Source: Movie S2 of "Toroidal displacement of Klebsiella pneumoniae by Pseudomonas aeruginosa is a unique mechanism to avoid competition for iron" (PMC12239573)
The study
The authors examine how two bacteria, Pseudomonas aeruginosa and Klebsiella pneumoniae, interact on agar surfaces with different nutrient content, mostly by placing a spot of P. aeruginosa on a lawn of K. pneumoniae. They also test mutants and products of P. aeruginosa, including rhamnolipid, a surfactant it secretes.

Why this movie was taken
It tests purified rhamnolipid with no P. aeruginosa on the plate. One whole petri dish (90 mm in the paper's assays) carries a 16-hour-old lawn of K. pneumoniae, probably strain KPPR1 on M9 minimal medium with 1% agar (neither is stated for this movie). A commercial rhamnolipid mixture, 10 mg/mL in water, is applied to the centre in 10 µL volumes three times, at 0, 10 and 15 min, at 37 °C. The view is greyscale, apparently without a fluorescent marker; the bright band near the rim appears to be lighting glare. The printed clock runs from 00:00 to 25:02 min. Single panel, no scale bar; the water control is not shown.

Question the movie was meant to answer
Does rhamnolipid alone have any effect on a K. pneumoniae lawn, and if so, where and when?

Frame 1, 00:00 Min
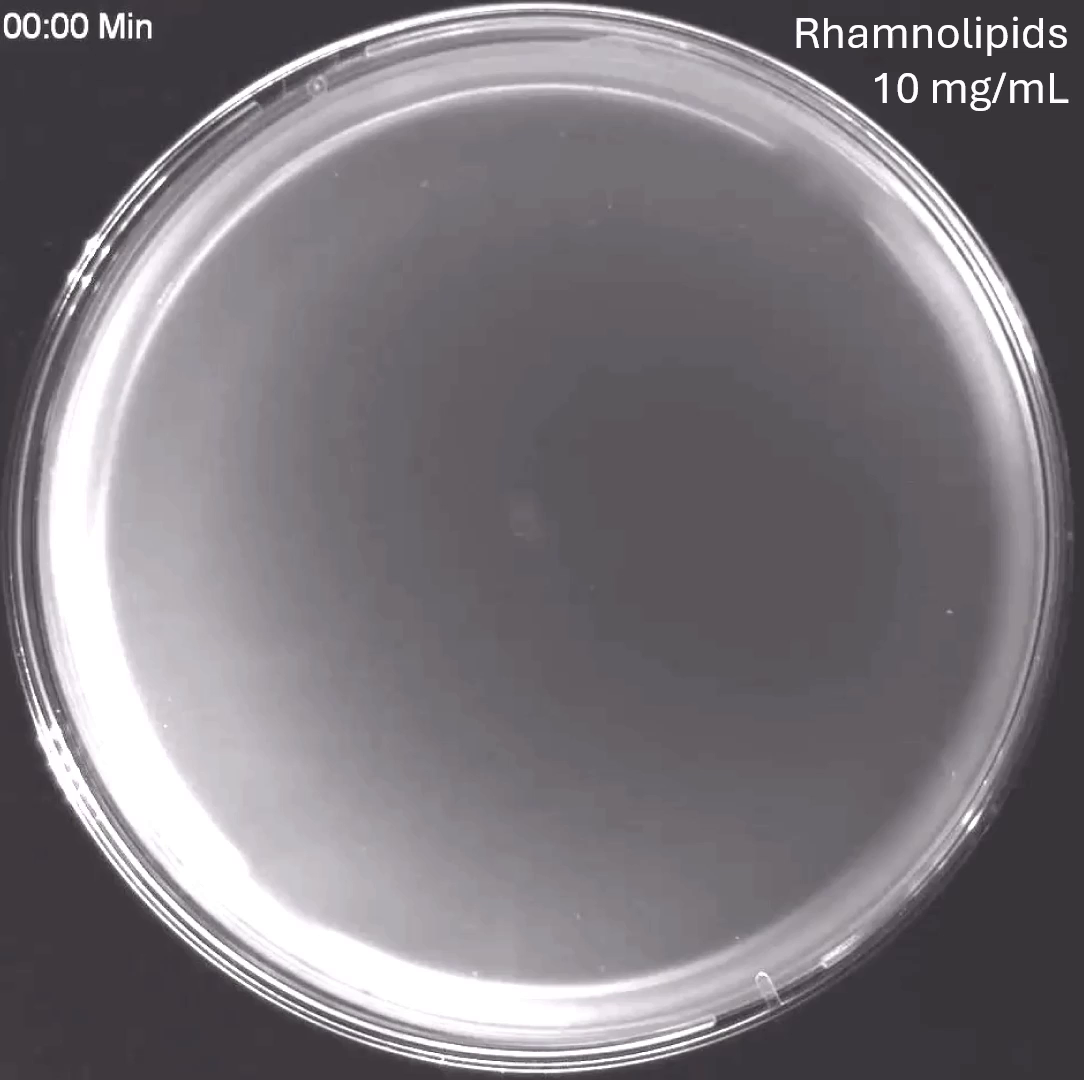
The lawn is a continuous layer of *K. pneumoniae* that has grown for 16 hours on the agar. These cells typically lack flagella and do not swim, and they wrap themselves in a hydrated polysaccharide capsule, so a lawn usually stays where it grew, held in a thin wet film that draws water and nutrients from the gel below. Rhamnolipid, a sugar head joined to fatty acid tails, is normally made by *P. aeruginosa*, which uses it to lower surface tension and wet the surface ahead of its swarms. Here it arrives without its producer, so any response cannot come from live competitors, their motility or contact killing.

The surfactant might damage *Klebsiella* membranes, which should thin the lawn mainly where it reaches an effective dose. It might instead create a surface-tension gradient that drags fluid and passive cells outward within minutes, faster than growth could explain. It might also do nothing.

At 00:00 the lawn looks intact, with no cleared zone, ridge or advancing front. A faint, irregular pale mark near the centre has no drop-like outline, so it is probably a reflection in the lid. The smooth shading across the dish follows the lighting, so it should not be read as differences in cell density.

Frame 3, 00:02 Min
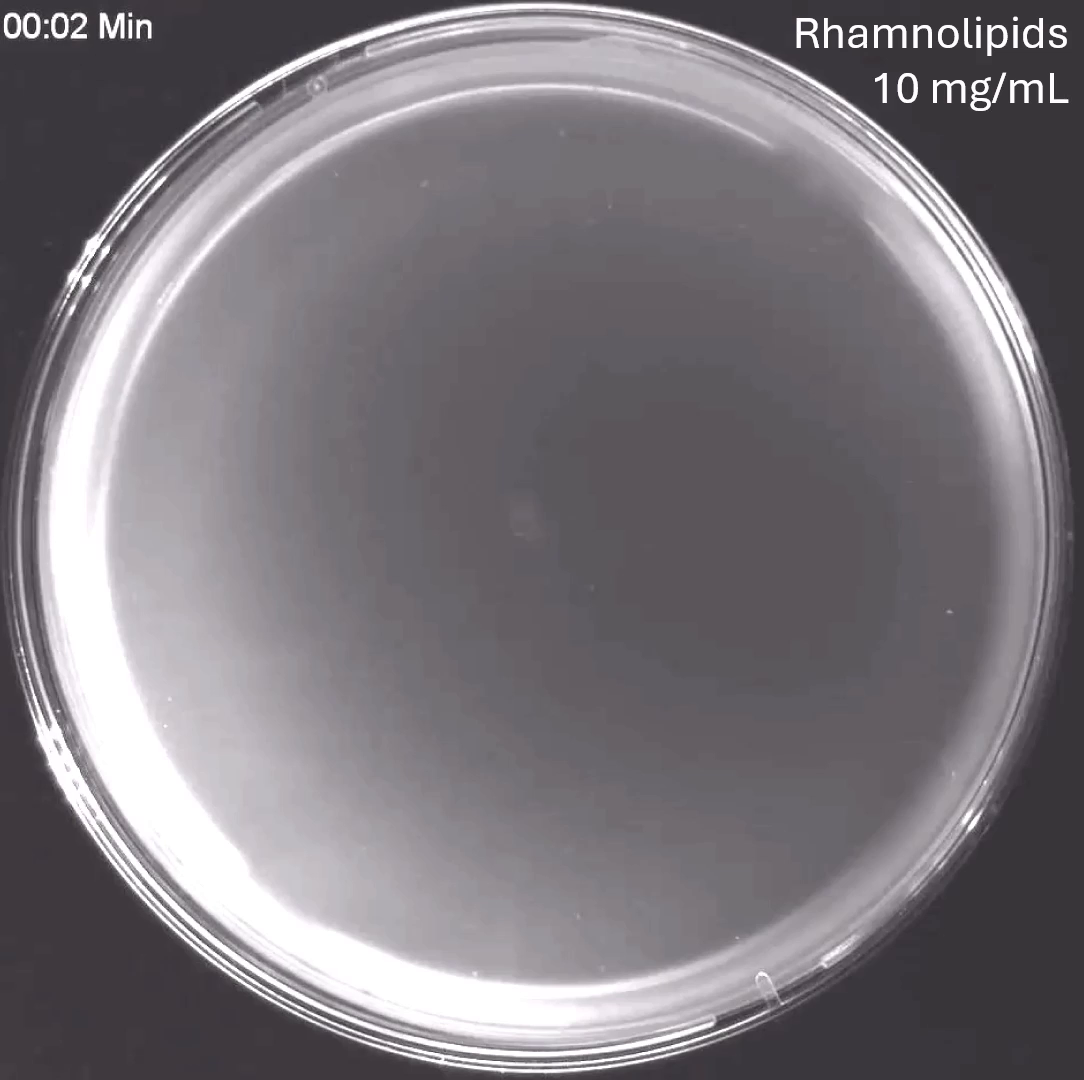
The *Klebsiella* lawn has not visibly responded. The clock reads minutes and seconds, so only about two seconds have passed, and the cell layer remains continuous, with no clearing, ridge or travelling front. The faint mark near the centre keeps its size and outline. Liquid carrying surfactant should have begun to spread or soak in, so this steadiness fits a reflection in the lid better than a drop, and no pipette has yet come over the plate. The lawn is therefore most likely still untreated.

This interval is too short to argue against either membrane damage or surface-tension-driven transport. Growth is also negligible over two seconds, so the lawn seen here serves as the baseline for judging any later displacement or thinning.

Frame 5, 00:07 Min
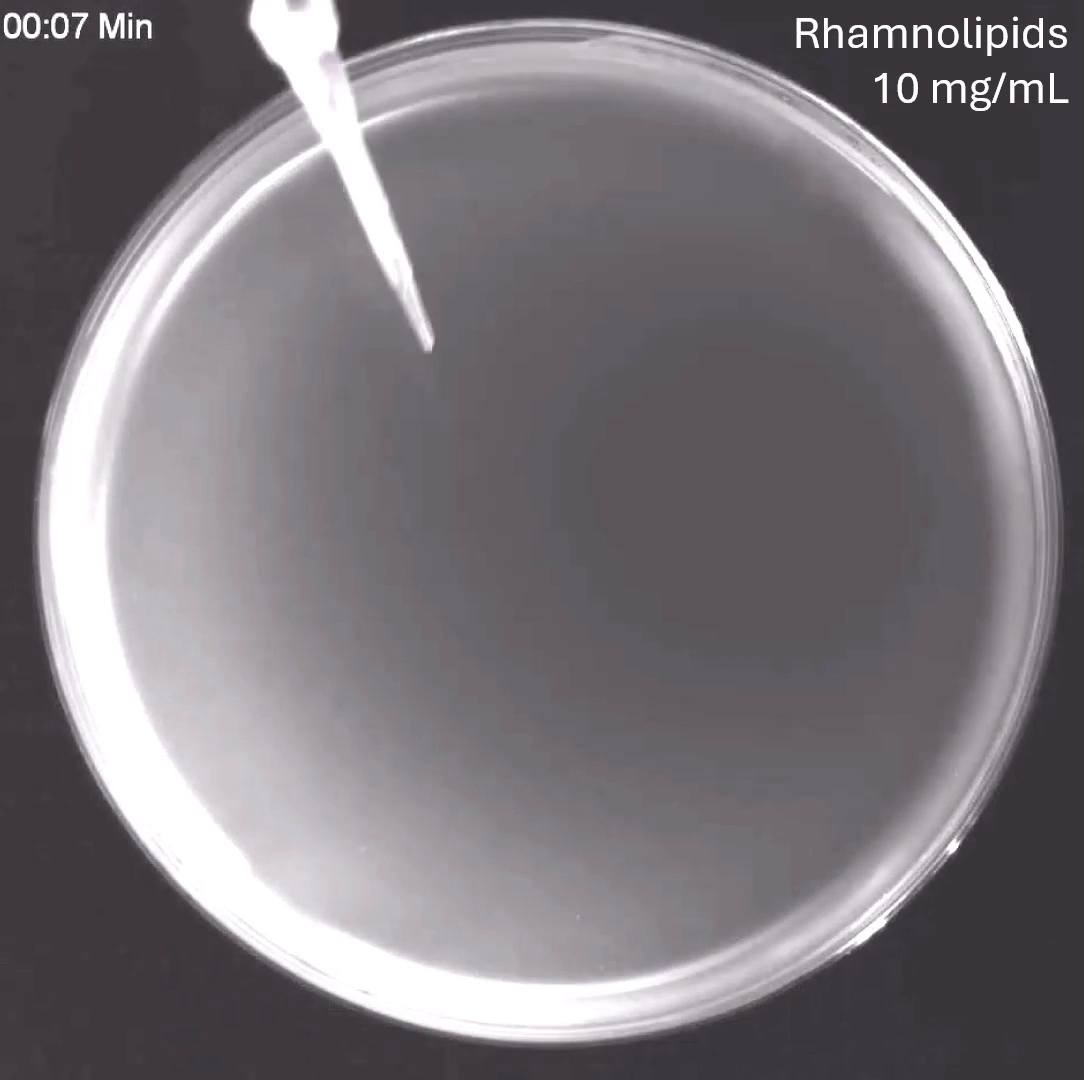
The *Klebsiella* lawn is still untreated and unchanged: the pipette tip is over the plate, off-centre, and no drop or wetted patch is visible on the cells. The outer rings and small specks have vanished along with the faint central mark, so the lid has probably just been removed and the mark belonged to it.

The lawn stays continuous with the plate open, so a few seconds of exposure to air do not visibly disturb it. The coming 10 µL should carry about 100 µg of rhamnolipid, by my estimate enough to coat the whole dish surface with a single molecular layer several times over. Supply alone therefore need not confine an effect to the drop's footprint, although the capsule-rich film or absorption into the agar still might.

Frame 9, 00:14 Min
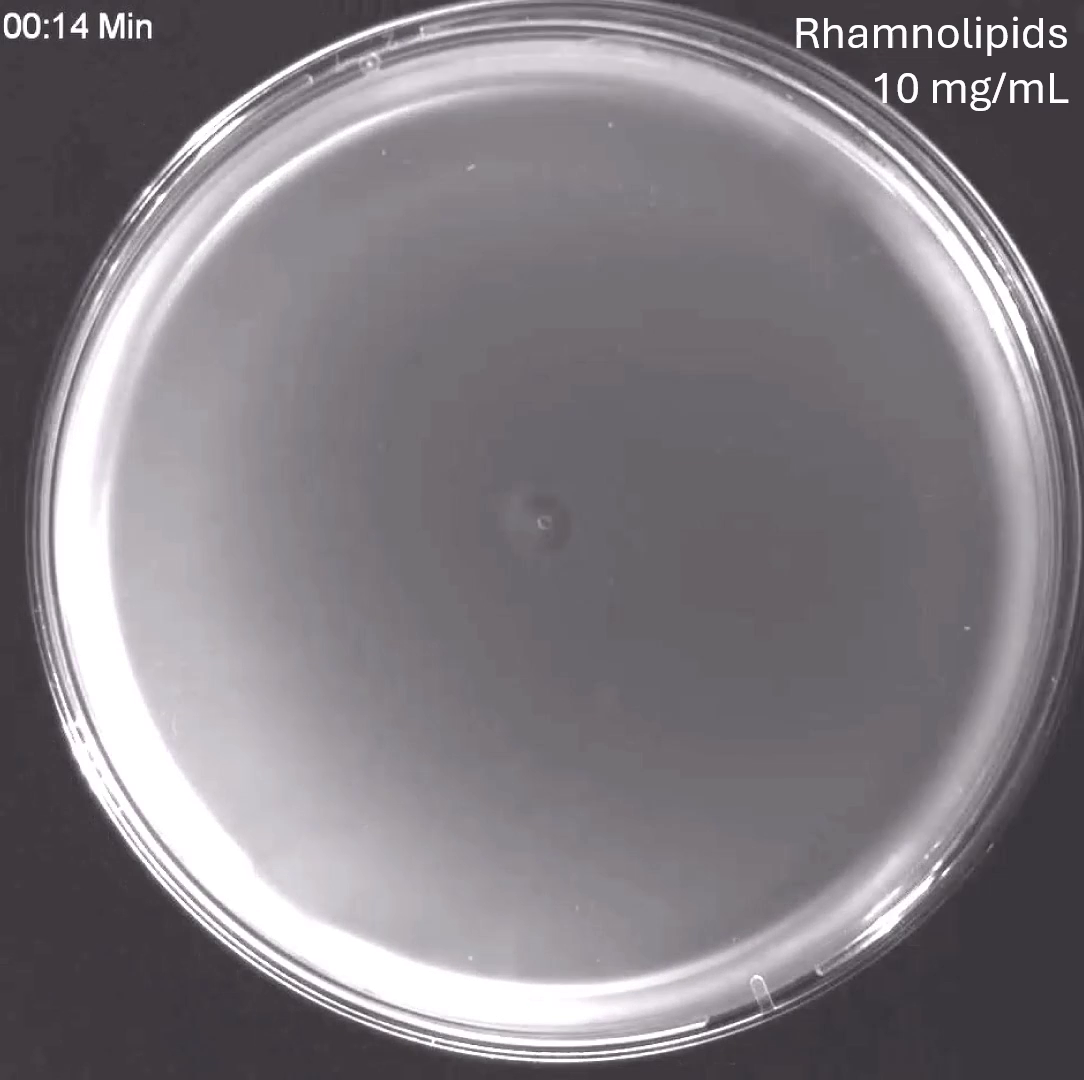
The *Klebsiella* lawn has just met its first rhamnolipid, and it shows no wide-scale response within about five seconds. At 00:09 a bead of liquid hung from the tip over the centre. By 00:14 the pipette is gone, and the returning rings and specks suggest the lid is back. The landing itself is not seen. A patch about 6 to 7 mm across, by my estimate, lies where the tip pointed, pale on one side and dark on the other as a low drop of 10 µL might look. At its middle sits a bright ring about 1 mm across, probably a bubble stabilised by the surfactant. The lid's reflection overlaps the pale side, so that half is less certain.

Beyond the patch the lawn stays continuous, with no outward ridge or front. On a free water film, surfactant can travel centimetres per second, so the cells and their capsule probably resist being dragged. A molecularly thin rhamnolipid layer could still have spread unseen without moving them. Membrane damage remains untested: even quick lysis might not visibly thin the lawn this soon.

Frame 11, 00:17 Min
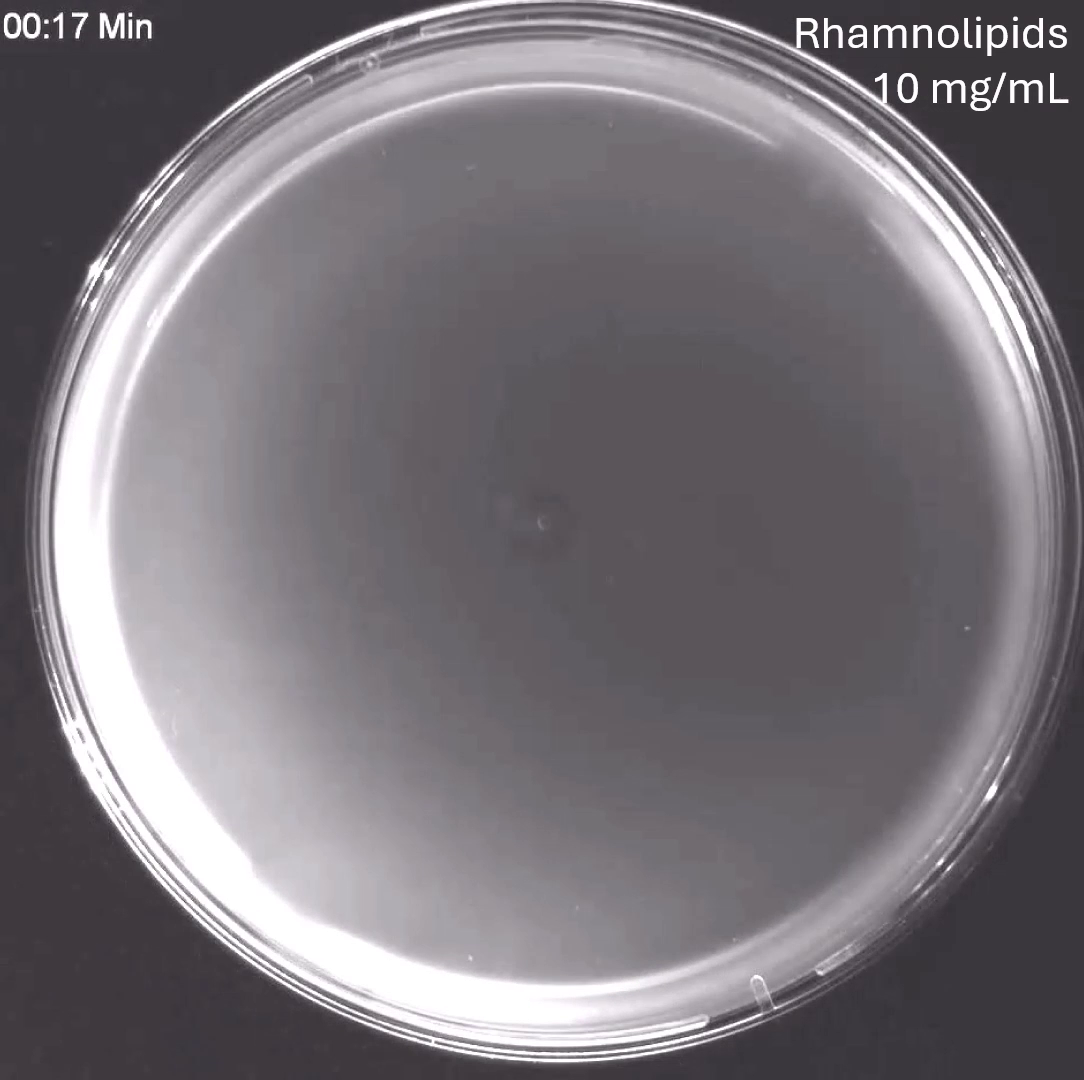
The *Klebsiella* lawn responds only under the drop in these three seconds. The treated patch stays about 6 mm across, by my estimate, but now looks dark around much of its small bubble instead of half pale. The drop is probably flattening, wetting the cells or soaking into the gel, although some of the change comes with the light. The whole dish looks darker and the glints at the rim change with it, perhaps as the experimenter's hand withdrew. Lysis would not dim the lawn over such a wide area this fast, and surfactant-driven transport should leave a ridge or front, which is absent.

The liquid is not yet visibly spreading across the lawn. Capsule polysaccharide could be holding the cells and water film in place. Rhamnolipid could still be moving ahead of the visible liquid as a thin surface layer, or working slowly on cells under the drop. A slower response remains open.

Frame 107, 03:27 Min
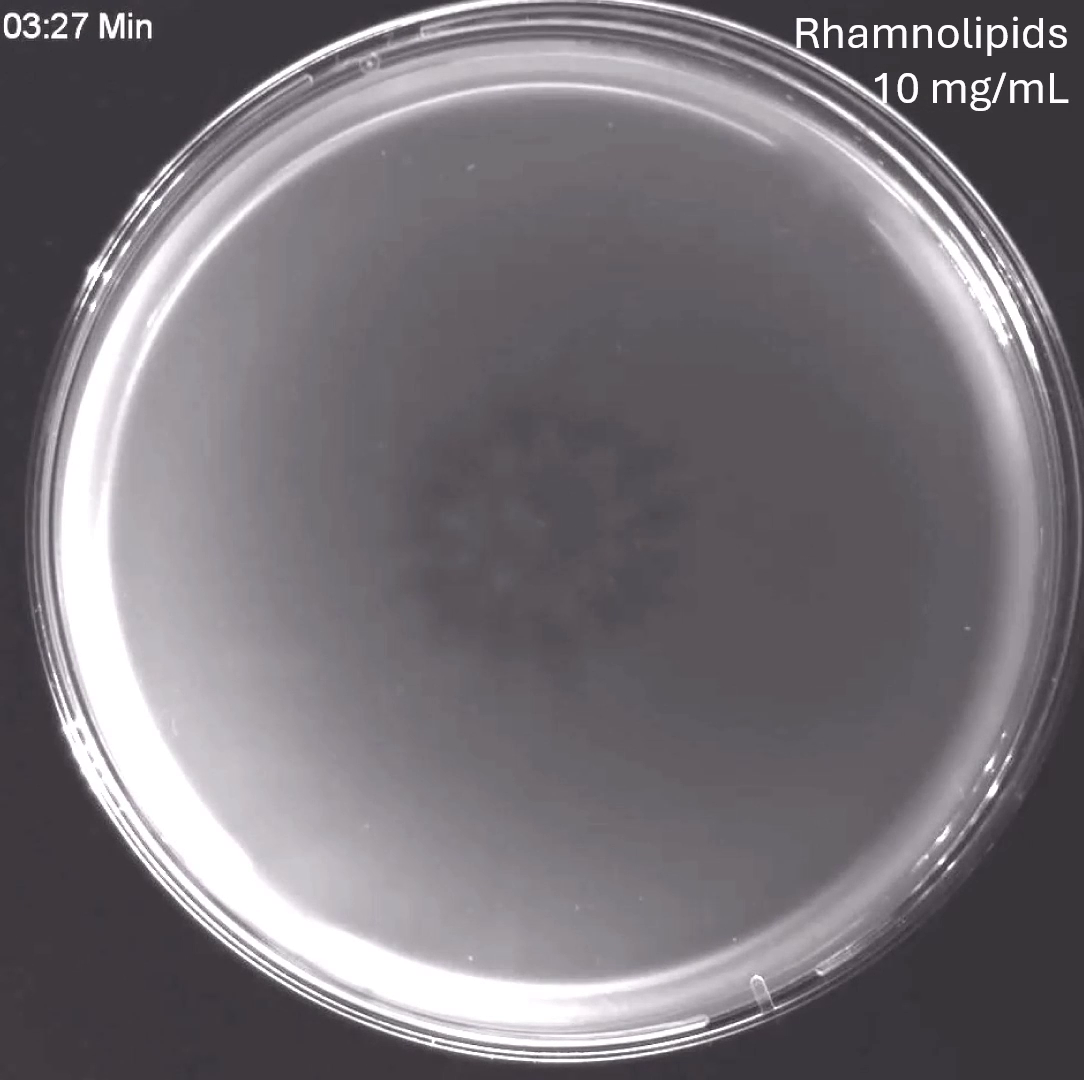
The *Klebsiella* lawn has now responded: rhamnolipid is probably driving fluid outward through it and carrying passive cells along. The dark patch around the bubble widens to about 8 mm by 00:22, the bubble is gone by 00:27, and dark fingers then sprout, 15 to 20 seconds after delivery. They branch outward at about 0.3 mm per second and span roughly 20 mm by 00:47. Spread then slows sharply, reaching only about 25 mm by 03:27, while the fingers broaden and blur into a patchy dark zone. If the capsule held the liquid in place, it did so only for those first seconds.

Diffusion would cover only about half a millimetre in this time, and growth is far too slow. Flow toward higher surface tension is one mechanism proposed for the tendrils of *P. aeruginosa* swarms (PMC10327653), and branching is expected where fluid runs faster through deeper film. The slowing fits a weakening gradient as rhamnolipid dilutes or soaks in.

Darker fingers probably mean fewer light-scattering cells, although wetting or lysis could also darken them. Paler patches between them may be cells left behind. Beyond one finger tip the lawn brightens faintly from about 01:00 and fades by 03:27, perhaps cells pushed ahead. The rest of the outer lawn looks unchanged.

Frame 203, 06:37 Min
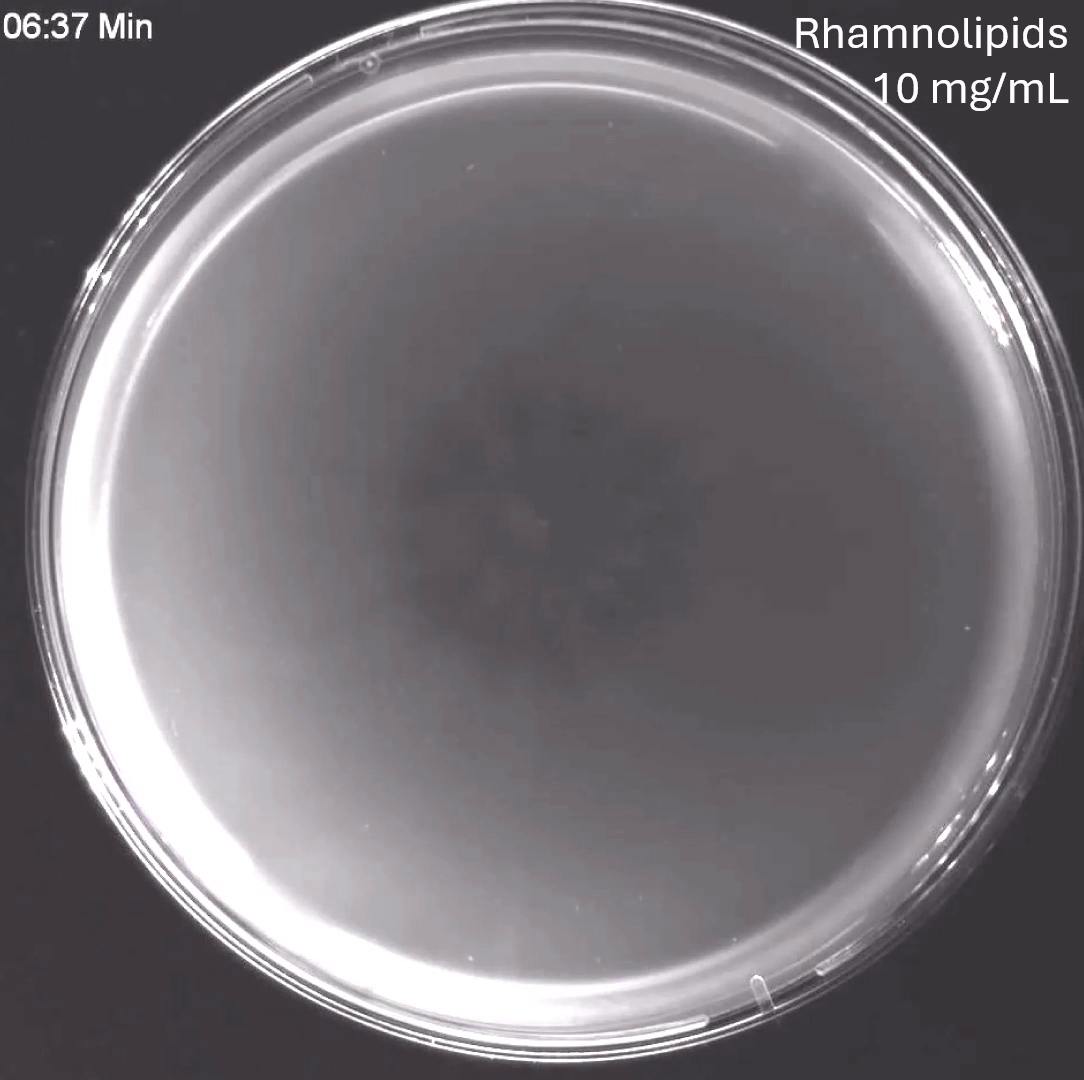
The treated zone is now mostly filling in rather than advancing. The paler patches of *Klebsiella* lawn between the fingers fade gradually until the centre is a more even dark area by 06:37. If those patches were cells left behind, as I suggested, they did not stay intact: fluid still draining along the fingers may be carrying them off, or rhamnolipid seeping sideways may be loosening or lysing them. Wetting that makes the layer scatter less light would look the same.

The scalloped edge creeps out from about 25 to 27 mm across, by my estimate. That is about 1 mm of radius in three minutes, where diffusion alone would probably add about half a millimetre, so weak film flow may continue alongside seepage. The slowing from the first burst fits a mostly spent gradient from the single dose so far.

No pale ridge of displaced cells is visible at the edge, so outward transport remains unproven unless they are spread too thinly to see. The outer lawn is unchanged.

